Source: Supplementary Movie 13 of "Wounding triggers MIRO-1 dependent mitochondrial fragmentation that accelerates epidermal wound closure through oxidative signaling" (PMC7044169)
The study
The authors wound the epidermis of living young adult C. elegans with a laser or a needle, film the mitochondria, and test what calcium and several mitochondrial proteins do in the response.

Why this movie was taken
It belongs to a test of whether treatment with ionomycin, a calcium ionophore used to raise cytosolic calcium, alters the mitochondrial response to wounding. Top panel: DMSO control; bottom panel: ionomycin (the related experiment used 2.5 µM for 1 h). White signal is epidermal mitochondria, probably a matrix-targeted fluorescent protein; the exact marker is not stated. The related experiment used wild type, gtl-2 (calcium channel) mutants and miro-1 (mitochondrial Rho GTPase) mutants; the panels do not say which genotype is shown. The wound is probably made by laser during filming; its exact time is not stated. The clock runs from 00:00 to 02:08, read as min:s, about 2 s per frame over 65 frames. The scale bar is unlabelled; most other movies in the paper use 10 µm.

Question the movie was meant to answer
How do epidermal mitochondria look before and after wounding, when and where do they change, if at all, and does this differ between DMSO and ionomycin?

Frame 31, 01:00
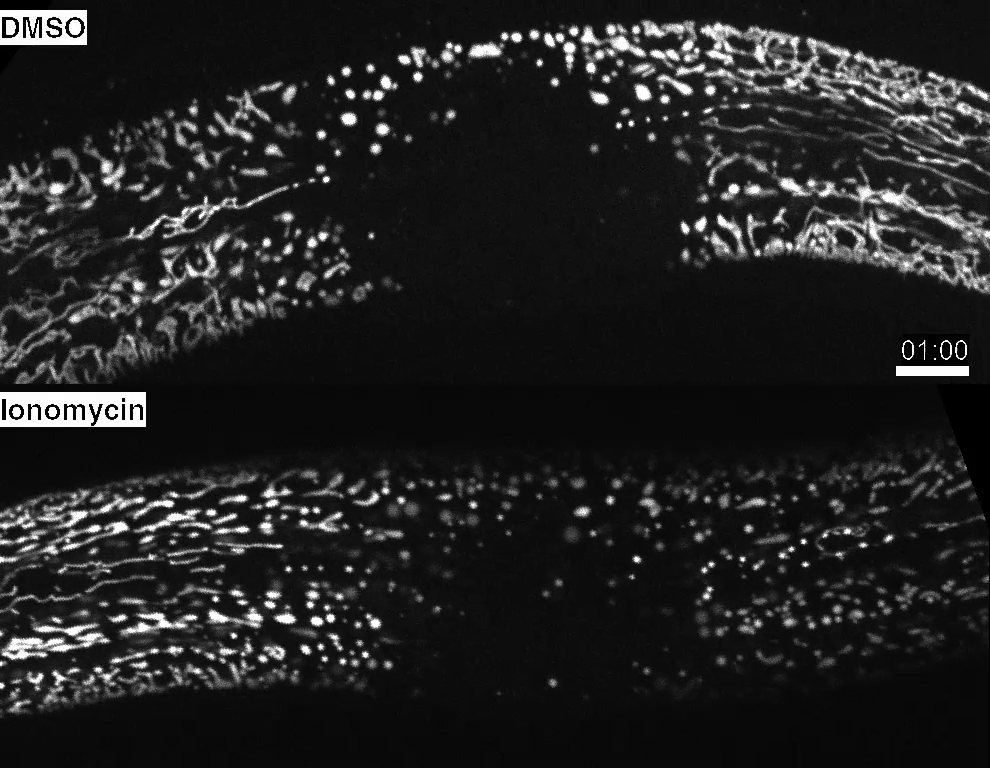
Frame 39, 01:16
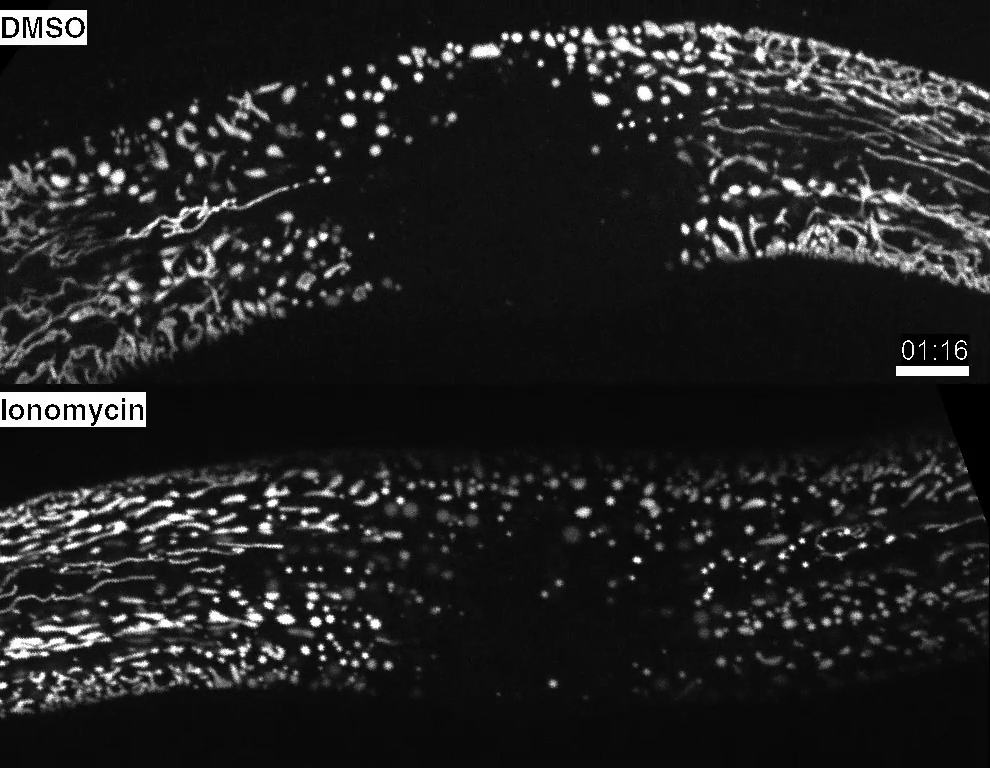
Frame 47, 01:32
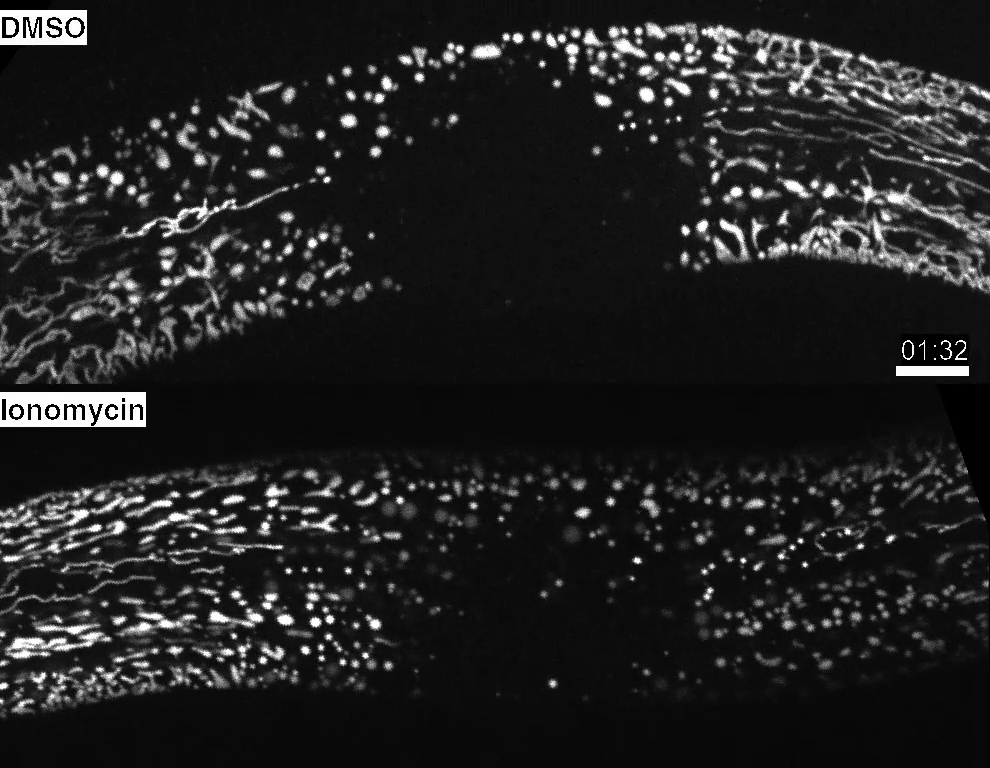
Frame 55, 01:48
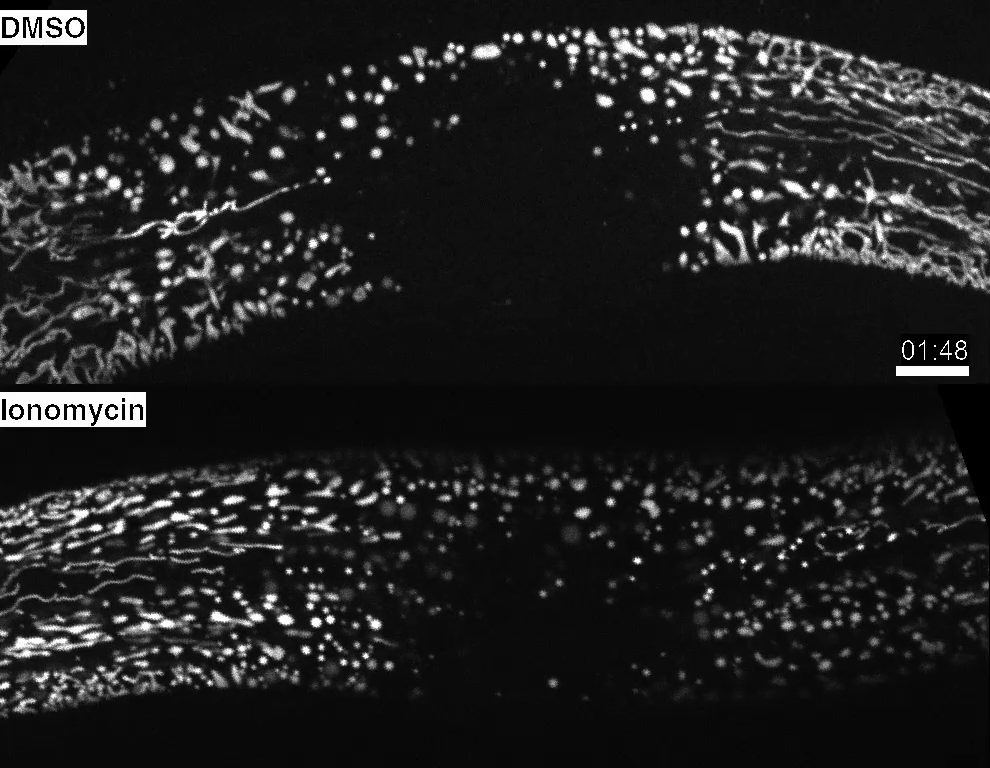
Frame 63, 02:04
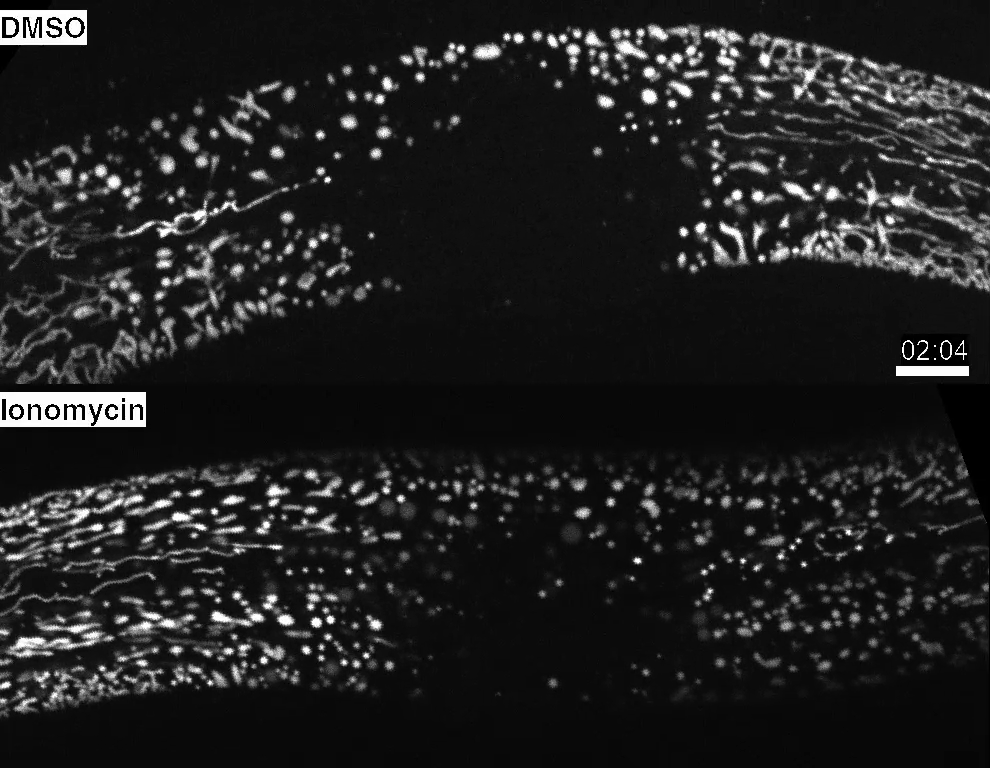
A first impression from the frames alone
Delayed rounding appears far from the wound while mitochondria nearer to it stay elongated. Seen: after about 00:50, plump bright spheres form near the far end of the imaged flank. Between them and the rounded marginal bodies, curved and branched rods persist to the end. The late response is therefore not a simple front that weakens with distance. Inference: a second, delayed trigger may act, such as secondary calcium release, local stretch or bending, or a patch with weaker mitochondrial anchoring. The background and the notes treat sensitivity as local but do not explain a distant patch responding while an intermediate one resists. Caveat: this flank dims and blurs after the hit, so spheres from another depth could be entering focus.

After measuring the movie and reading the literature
Far mitochondria round late, after nearer ones change
After a laser wound in worm skin, mitochondria about 50 micrometres away really do ball up late, about 30 to 65 seconds after the hit, but on that side most of those closer in had changed earlier and about as many of them ended up round, so the film gives no good evidence for a separate far patch or a second trigger.

No calcium sensor or z-stack exists for this movie, so the cause cannot be tested here. The test that could be run, whether rounding comes later with distance, came out only partly in favour of a single spreading response.

The sight itself is real. In this gtl-2 mutant, mitochondria 40-55 µm from the wound begin as sheets and rings and condense in place into large spheres between frames 22 and 42. Brightness falls smoothly and tissue movement is nearly over beforehand, so arrival from another depth is unlikely.

The contrast drawn from it is weak. Nearer mitochondria are not resistant: between frames 8 and 28 they break into pieces that shorten and thicken. Some become spheres and others stop as rods. At the end 10 of 21 bodies are compact at 25-40 µm and 6 of 20 at 40-55 µm. A peak by area at 40-45 µm is not significant (p = 0.08).

On this flank near tissue changes before far: median frame 28 against 42 in non-overlapping tiles (6 and 9 tiles, p = 0.02). Several results limit this. Beyond 35 µm there is no order (13 tiles, rho 0.14). The lower flank shows no reliable order (25 tiles, rho 0.31, p = 0.13). The spheres alone do not differ in time between zones (8 and 7 spheres, p = 0.56). The "steady rise" that the first reader named as a refutation is therefore met between zones, not throughout.

Elsewhere, overlapping tiles show outward delay in 6 of 10 wound sides: 4 of 6 gtl-2 and 2 of 4 wild type. Both failing gtl-2 sides are the ionomycin panel, whose timing is spoiled by frame jumps. Far rounding does not exceed near rounding on either side of the second gtl-2 animal, but on the ionomycin right side it does not fall (20 of 49, then 24 of 50).

The paper reports rounding spreading to 50-70 µm over minutes, and less far in gtl-2; its plotted distances include these spheres. It measures only the farthest rounded body. A review states that wound calcium lasts at least an hour, so a second release is not required.

My reading, about 70% likely, is one graded response, earlier within about 35 µm, with variable end shapes. A second trigger is about 10% and not excluded. Why some rods stall is unknown. Interest is low.

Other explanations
1. Second delayed trigger acting together over the far zone: about 10%. For: far tiles change with no order beyond 35 µm. Against: nearer bodies changed first, several spheres form in between, no excess of far rounding by count. No calcium channel, so not excluded.
2. A graded signal that reaches everywhere early, with each mitochondrion responding at its own delay: about 10%, and hard to separate from the best explanation. For: the spheres' similar times and the flat WT sides. Untested.
3. Spheres entering focus: about 3%. Against: in-place condensation, smooth brightness. One plane leaves small bodies open.
4. Local stretch or bending: about 5%. For: 14-27 px motion after the hit. Against: nearly over by frame 21.
Not exclusive: local differences in anchoring or starting shape may set how round a fragment becomes (untested); and the 40-45 µm area peak may be chance among few bodies (permutation p = 0.08), though the dips on the lower flank and the ionomycin right side mean patchiness is not ruled out.

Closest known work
PMC7044169 (opened; source paper) is nearest: same spreading rounding over 50-70 µm in minutes, shorter in gtl-2; it plots only farthest extent. What is left as new is small: near-before-far timing on this flank and level timing beyond 35 µm.
PMC7855202 (opened; review): wound calcium rises at once and lasts at least 1 h, reduced by gtl-2 or itr-1 knockdown; no distance timing in the passages read.
PMC7225088 (opened; Drosophila embryo): wounding reduces branching without major mitochondrial shape change.
Nemani et al. (MiST), not opened: known through the source paper; calcium- and MIRO1-dependent shape change in cultured cells.

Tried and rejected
Skeleton width per bin: too coarse. Frame-wide sharpness and brightness: gradual fall, no refocus event. Repeated frames: none. First multi-movie run gave no output. Overlapping-tile p values are too optimistic; non-overlapping tiles kept the upper-flank order but not the lower, and the other animals were not re-run that way. Ionomycin timing set aside because of frame jumps, but its compact counts are reported. Changing the segmentation offset left upper-flank counts nearly the same (10-11 of 21 v 6-7 of 19-21). Limits: in a check the automatic wound centre is about 6 µm right of the hand-set one; Movie 12 scale read by eye, Movie 5 scale assumed.

